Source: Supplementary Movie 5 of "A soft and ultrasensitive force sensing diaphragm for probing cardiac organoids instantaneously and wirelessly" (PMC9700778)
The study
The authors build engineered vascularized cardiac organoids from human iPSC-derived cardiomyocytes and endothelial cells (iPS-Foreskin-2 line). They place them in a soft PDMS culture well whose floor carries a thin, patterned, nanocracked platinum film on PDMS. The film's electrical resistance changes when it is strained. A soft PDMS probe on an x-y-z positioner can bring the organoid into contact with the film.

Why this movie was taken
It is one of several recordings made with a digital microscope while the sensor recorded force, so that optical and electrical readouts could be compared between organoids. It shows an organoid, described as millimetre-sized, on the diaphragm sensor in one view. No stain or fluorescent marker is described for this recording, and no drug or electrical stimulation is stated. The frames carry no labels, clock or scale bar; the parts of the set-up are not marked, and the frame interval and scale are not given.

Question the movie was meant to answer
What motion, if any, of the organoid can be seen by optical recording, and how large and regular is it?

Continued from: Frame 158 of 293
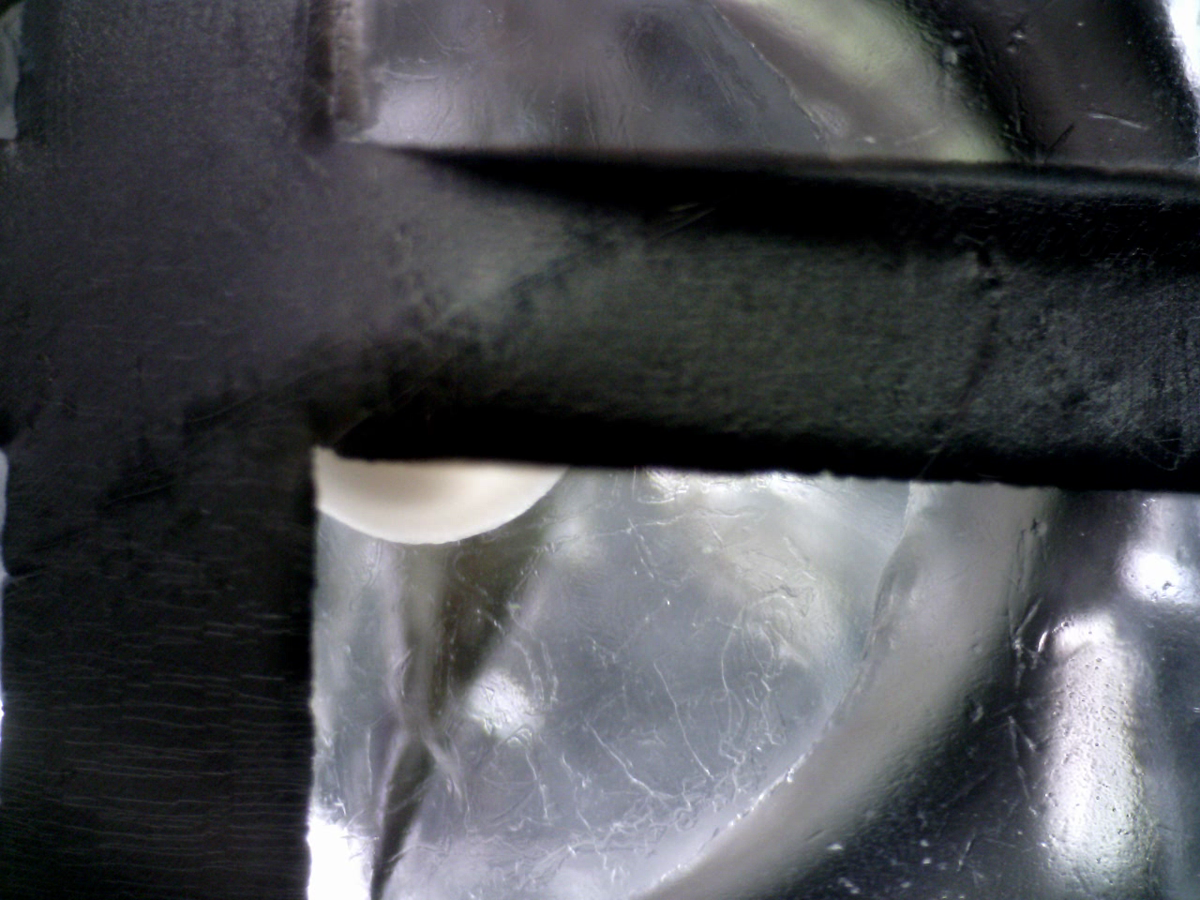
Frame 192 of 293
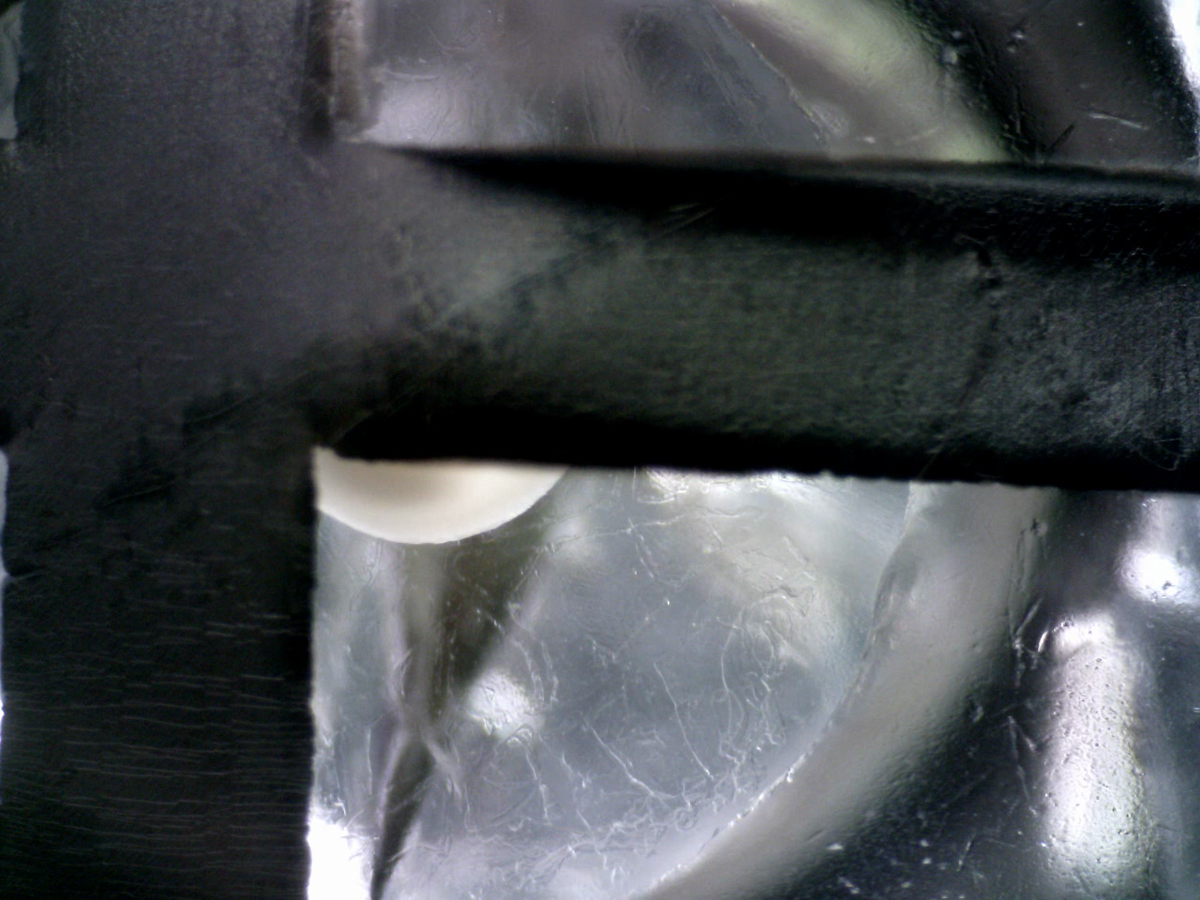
The organoid beats four more times in this interval and is at rest in frame 192, with the rim at its inner position and the film over the tissue at its dim level. The intervals between strokes look less even here than before, from about 6.3 to 8 frames, but some images are repeated within the interval, which distorts the apparent timing. It should not be taken for arrhythmia.

The outward excursion remains near 0.4 pixel. The bar edges hardly move, whereas in this study's recording of strongly beating organoids the bars themselves shift by about a pixel with every beat. That contrast fits a tissue that loads its diaphragm only slightly; differences in magnification or in how firmly the probe engages the organoid could also contribute.

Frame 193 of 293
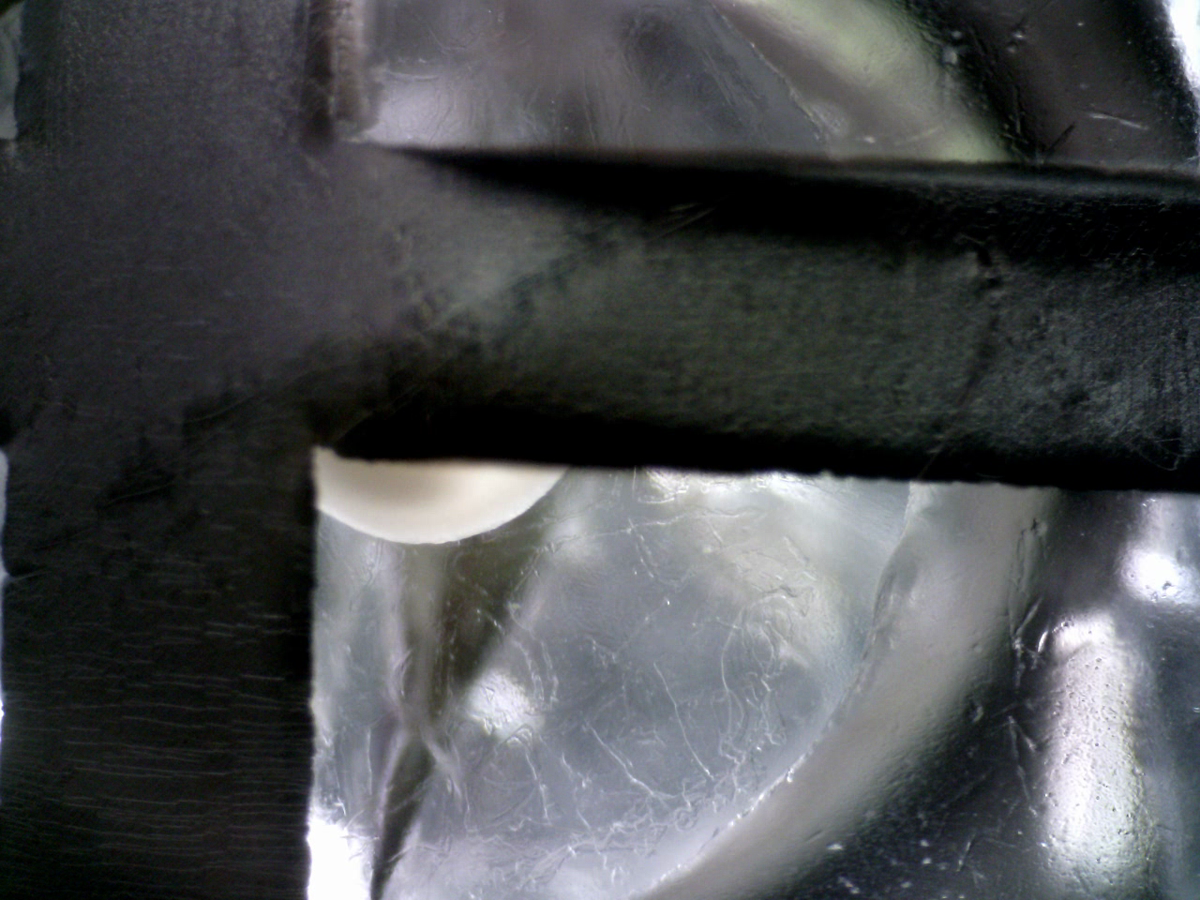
The organoid starts another beat between frames 192 and 193: its exposed rim moves outward by about 0.2 pixel from the resting position, and the film over the tissue begins to brighten with it. The two frames therefore catch the onset of contraction, as excitation has just reached the cardiomyocytes behind this margin and released calcium is engaging cross-bridges.

The stillness immediately before this is not a good measure of diastole, because the image was being repeated rather than renewed. The fine lines on the bars sharpen at the same moment for the same reason, and do not show nanocracks opening. The rim's shift is different: it has the direction and place of the earlier strokes.

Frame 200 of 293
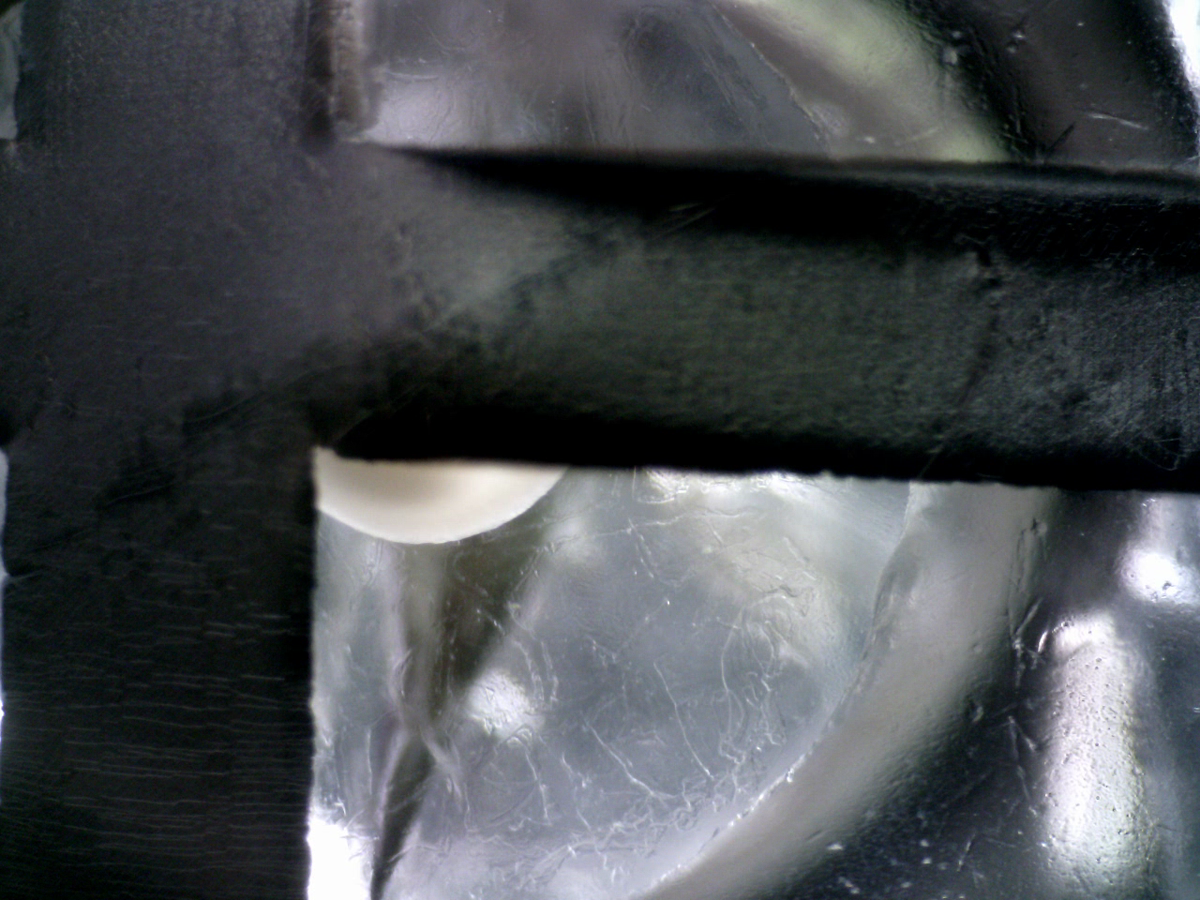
The organoid passes through one complete beat from frame 193 to 200. Its exposed rim finishes moving outward in frame 194, holds there in frame 195, falls back through frame 196, and is at its resting position from frame 197 to 200. The cardiomyocytes thus probably spend about three frames in mechanical activation and four at rest, a large active fraction for a single cycle.

That proportion matters for force. When beats follow closely, there is less time to reload the sarcoplasmic reticulum with calcium, and human iPSC-derived cardiomyocytes in monolayers have been reported to contract more weakly as their rate rises [PMC7511828]. A fast rhythm could therefore contribute to this organoid's small excursion, but that is a guess: the frame interval is unknown, and the rate cannot be stated in beats per minute.

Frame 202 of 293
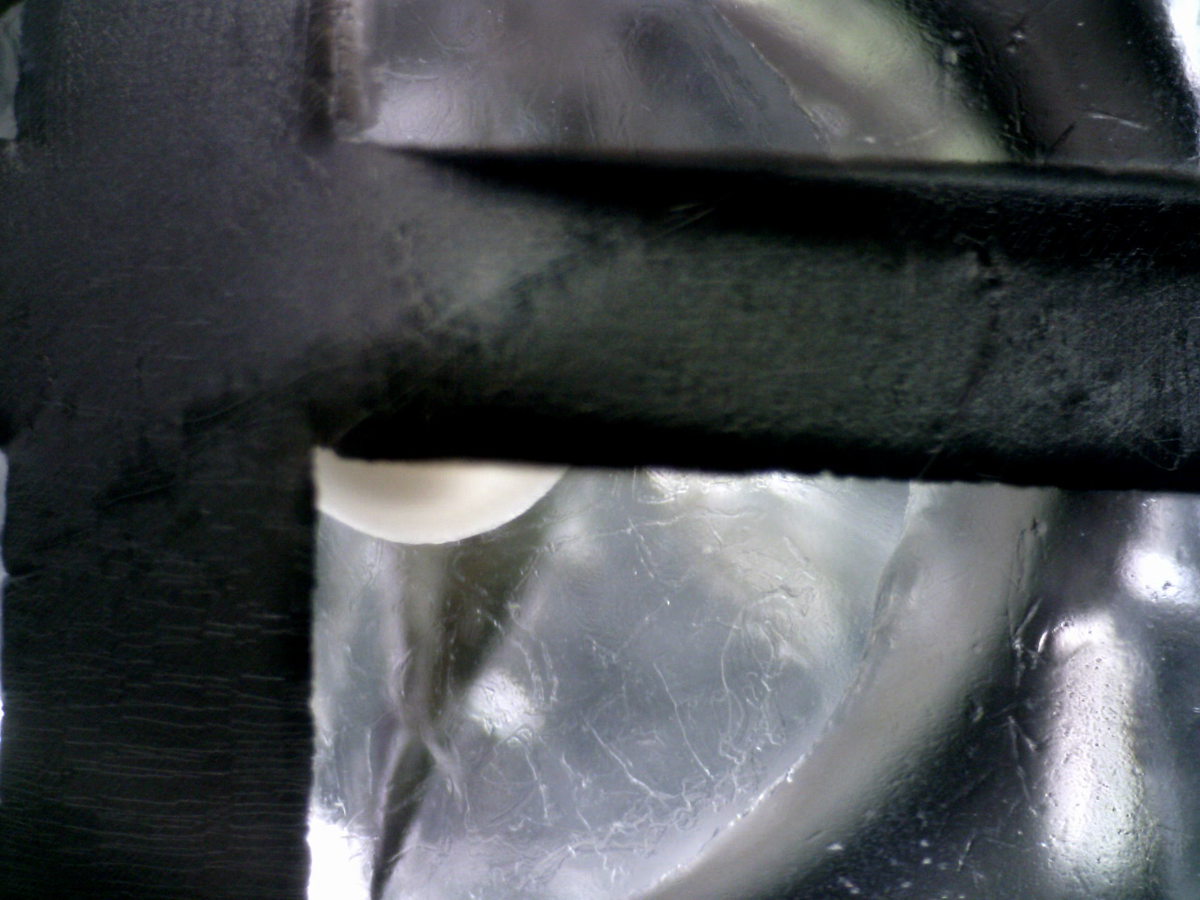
The organoid fires its next beat: the exposed rim is at rest in frame 200, jumps outward by almost 0.4 pixel in frame 201 and is slightly farther out in frame 202. Nearly the whole excursion happens within one frame step, so activation of the cells that move this margin is well synchronised at this time resolution. Gap-junction coupling would produce that, by letting one wave of depolarisation trigger calcium release throughout the tissue in a small part of the cycle.

The film where the bars cross brightens strongly over the same two steps, without its edges shifting visibly. The simplest reading is that the tissue presses on or tilts the diaphragm in front of it as it contracts, which changes how the metal reflects light. This is optical evidence of loading, though not a measurement of force.

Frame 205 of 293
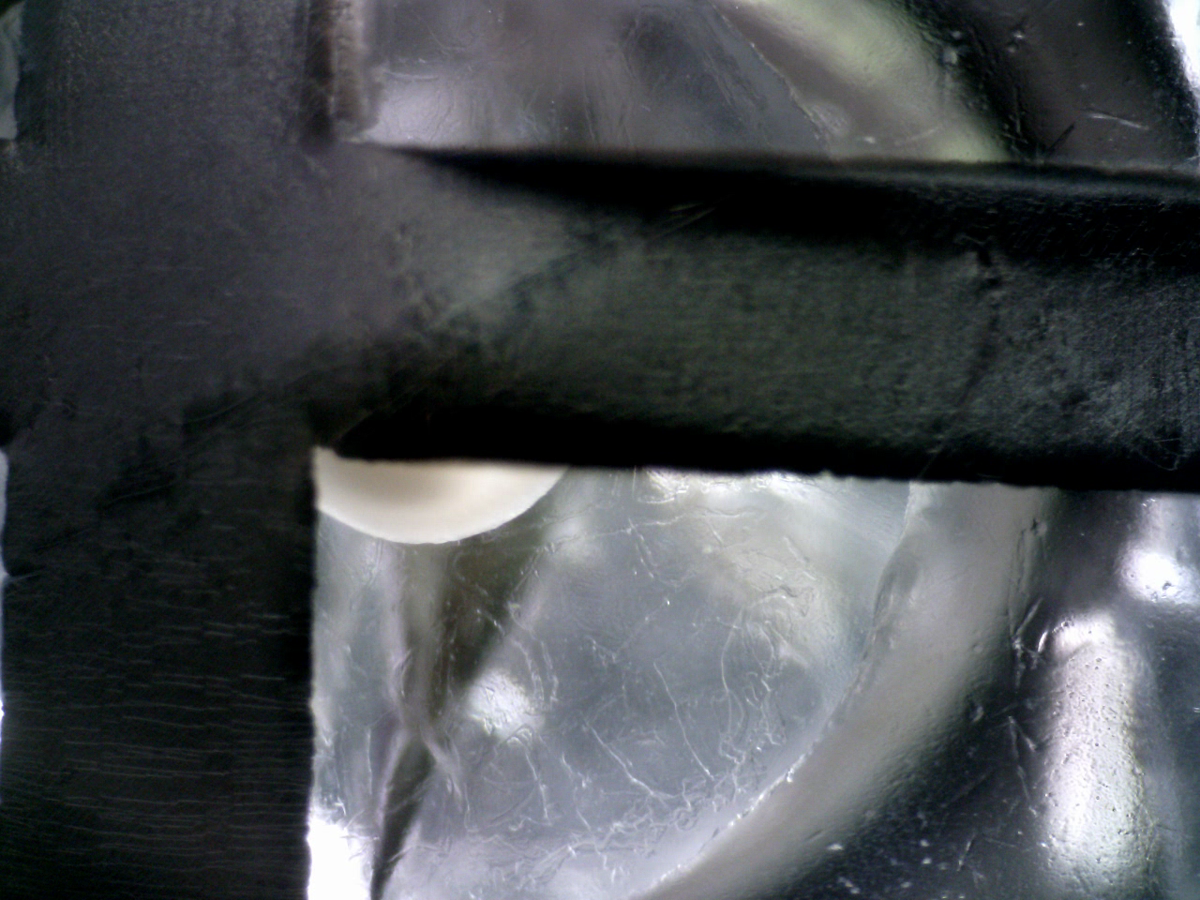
The organoid relaxes from frame 202 to 205: its exposed rim returns in steps of about 0.16, 0.15 and 0.1 pixel to the resting position, and the film over the tissue dims again. The return takes three frames, against essentially one for the preceding outward jump. The asymmetry fits a twitch, in which calcium release is quick but reuptake by the sarcoplasmic reticulum and detachment of cross-bridges are slower, particularly in immature cardiomyocytes.

The margin stops where it started, so this beat leaves no residual shortening. The alternative that the outward position is rest, and the inward one contraction, is less likely because the film's brightening goes with the outward position, as it does with the brief active stroke in the stronger organoids.

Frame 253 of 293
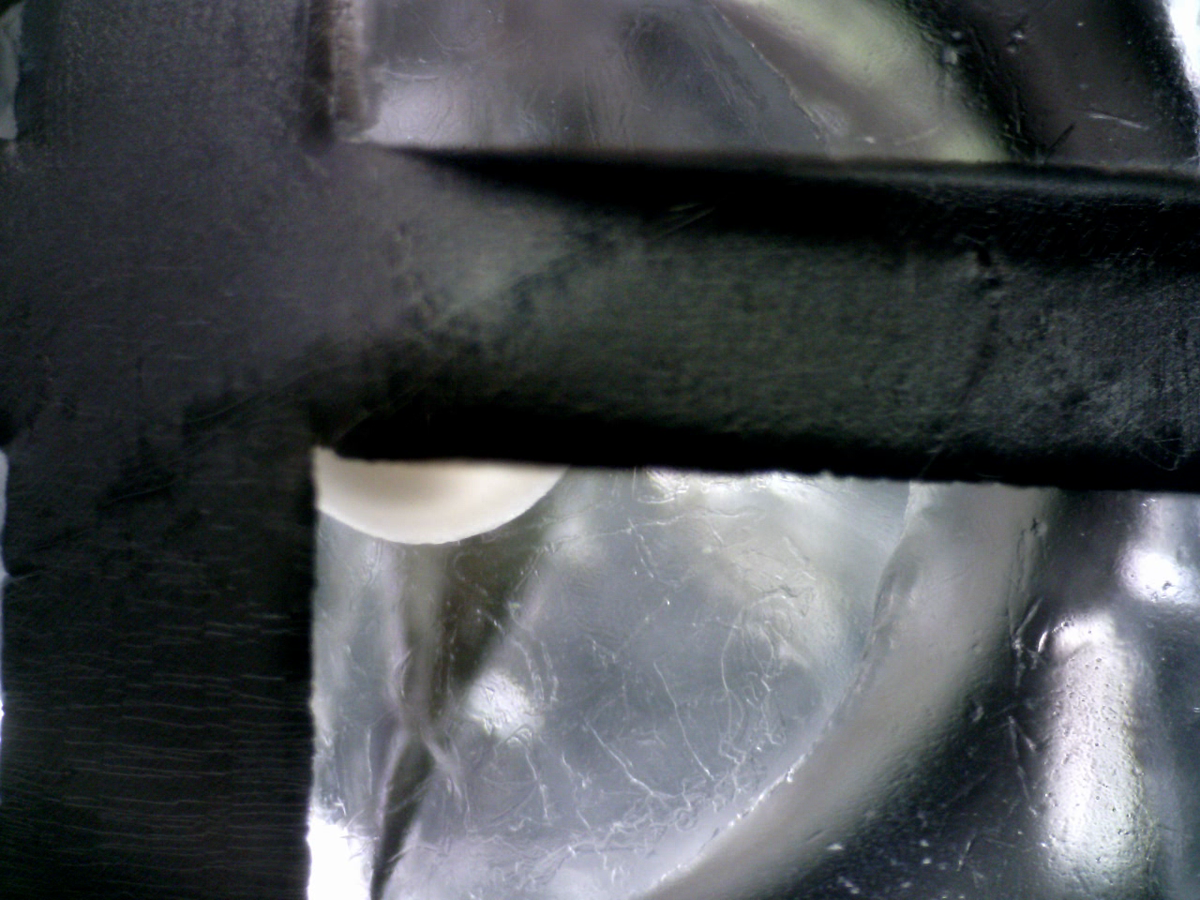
The organoid keeps its rhythm through another seven beats and is in the outward phase at frame 253. The intervals are still about 7.4 frames and the excursions about 0.4 pixel, so neither pacemaking nor contraction has visibly changed since the start. The tissue has not compacted, spread or slid on its support: the resting position of the rim has shifted by only about 0.05 pixel since the first frames.

The motion is uneven along the margin. The part of the rim away from the upright bar makes the largest excursion, and the part beside that bar moves less than half as far. Contracting tissue may be unevenly distributed, or that side may be held more firmly by contact. It could also be that the organoid rocks slightly as a whole, since an edge cannot separate local shortening from displacement of the entire body.

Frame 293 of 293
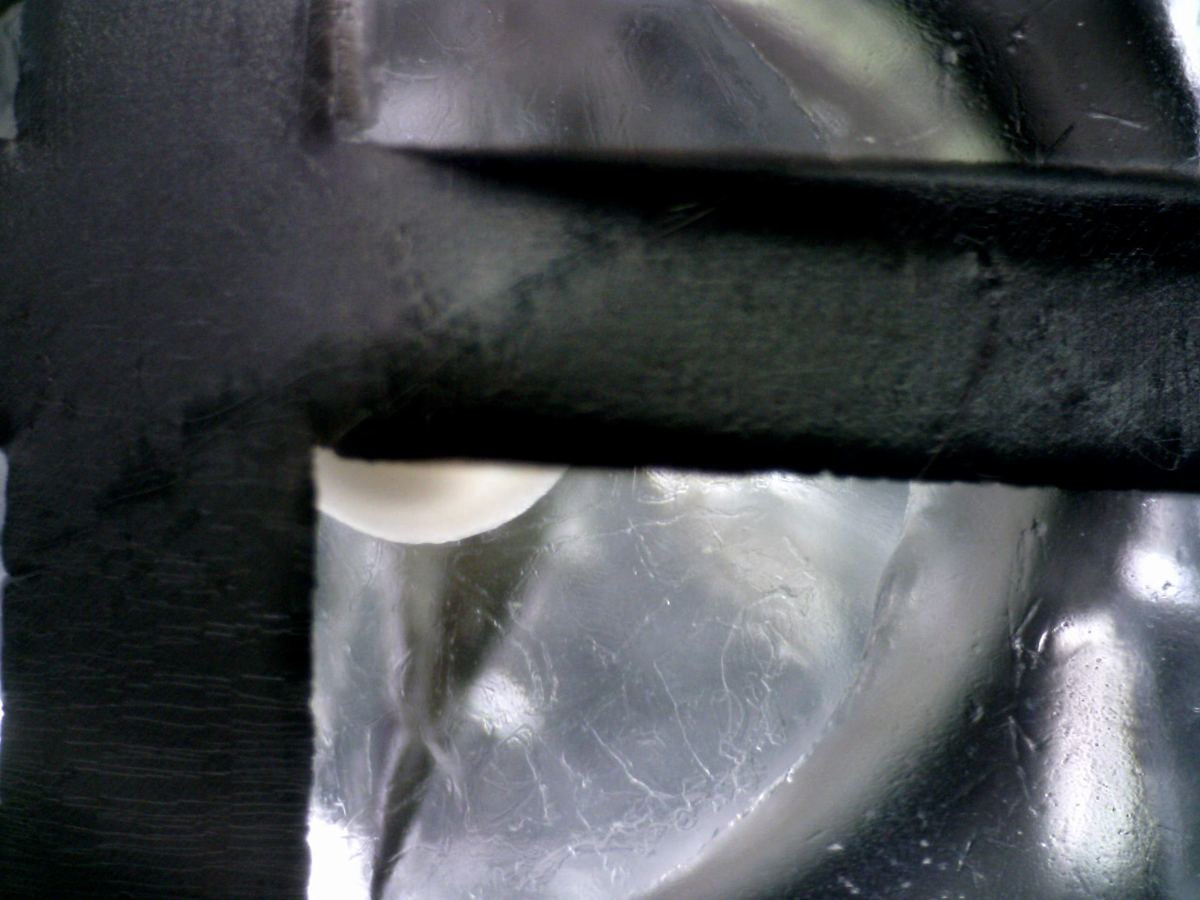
The organoid ends the recording still beating: five more outward strokes occur by frame 293, when the rim has just returned to rest. That makes 40 outward phases in 293 frames, counting the one in progress in frame 1, with a mean interval of 7.4 frames and a spread of about 0.4 frame, much of it from frame sampling and repeated images. The excursion stays near 0.4 pixel throughout.

For the question of motion, the answer is a very small and highly regular beat. The tissue is therefore viable enough to be excited and to contract, and the brightening film shows that each beat reaches the diaphragm. What remains open is why the movement is so weak. Few or immature sarcomeres, a rate that leaves little time for calcium reloading, or contraction held nearly isometric by the probe and diaphragm would each look like this, and the simultaneous force trace would help to separate the last from the others.

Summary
This organoid beats weakly but steadily. Excitation presumably spreads between human iPSC-derived cardiomyocytes through gap junctions and triggers calcium release, letting myosin pull on actin; calcium reuptake then relaxes the tissue. The movie shows only the mechanical end of that sequence.

The pale, opaque body exposes part of its rim beside the dark bars, which are probably the patterned film in front of it. The rim moves outward and returns in 40 cycles over 293 frames, one about every 7.4 frames. Each excursion is only about 0.4 pixel, too small to notice by eye, while the nearby bar edge holds still. The rim is out for about three frames and at or near rest for the others, and it goes out faster than it comes back. The film where the bars cross, directly over the organoid, brightens with each outward stroke, so the beat reaches the diaphragm. The tissue shows no contracture, compaction or slippage. The supplied kymograph misses all this because its line crosses the set-up away from the organoid.

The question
The movie answers it. The organoid moves, by roughly a tenth of a percent of its estimated width; if it is about one millimetre across, that is about one micrometre. The rhythm is very regular: intervals spread by about 0.4 frame around 7.4, much of that from frame sampling and a few repeated images, and the excursion hardly changes from beginning to end. This agrees with the authors' description of weak beating.

The rate in beats per minute is unknown without the frame interval. At 30 frames per second it would be near 245 per minute, far above the 30 per minute of another human cardiac organoid [PMC5618030], so the camera was probably slower. Contraction is probably the outward, brief phase, because the film over the tissue also brightens in the brief phase in the study's stronger organoids. The visible rim in the strong recording moves inward at that time, however, so the direction seen at one edge depends on how the tissue is held. No force can be read from this view.

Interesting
First, regular rhythm and weak movement coexist, so pacemaking and conduction work while displacement is poor. The companion recordings beat about every 13.5 frames (normal) and 59 frames (strong); if the frame rates match, the weaker organoids are the faster ones. Human iPSC-derived cardiomyocytes in monolayers have been reported to weaken with rate [PMC7511828], so the rate could contribute. I am confident of the intervals in frames, not of the cause. Pacing at several rates with calcium imaging would test it.

Second, the film changes its reflection over the organoid with almost no shift of its edges, whereas in the strong recording the bars move by about a pixel. Weak force, or loose engagement by the probe, could explain this. Changing the probe's height while recording force and optics would separate them.

Third, the rim beside the upright bar moves less than the rest and about one frame later, in both halves of the movie. Slow conduction, local restraint or slight rocking of the organoid could do this. I am less sure of the delay, because shading changes inside the tissue affect it. Faster imaging through a transparent support, with a voltage or calcium dye, would test it.

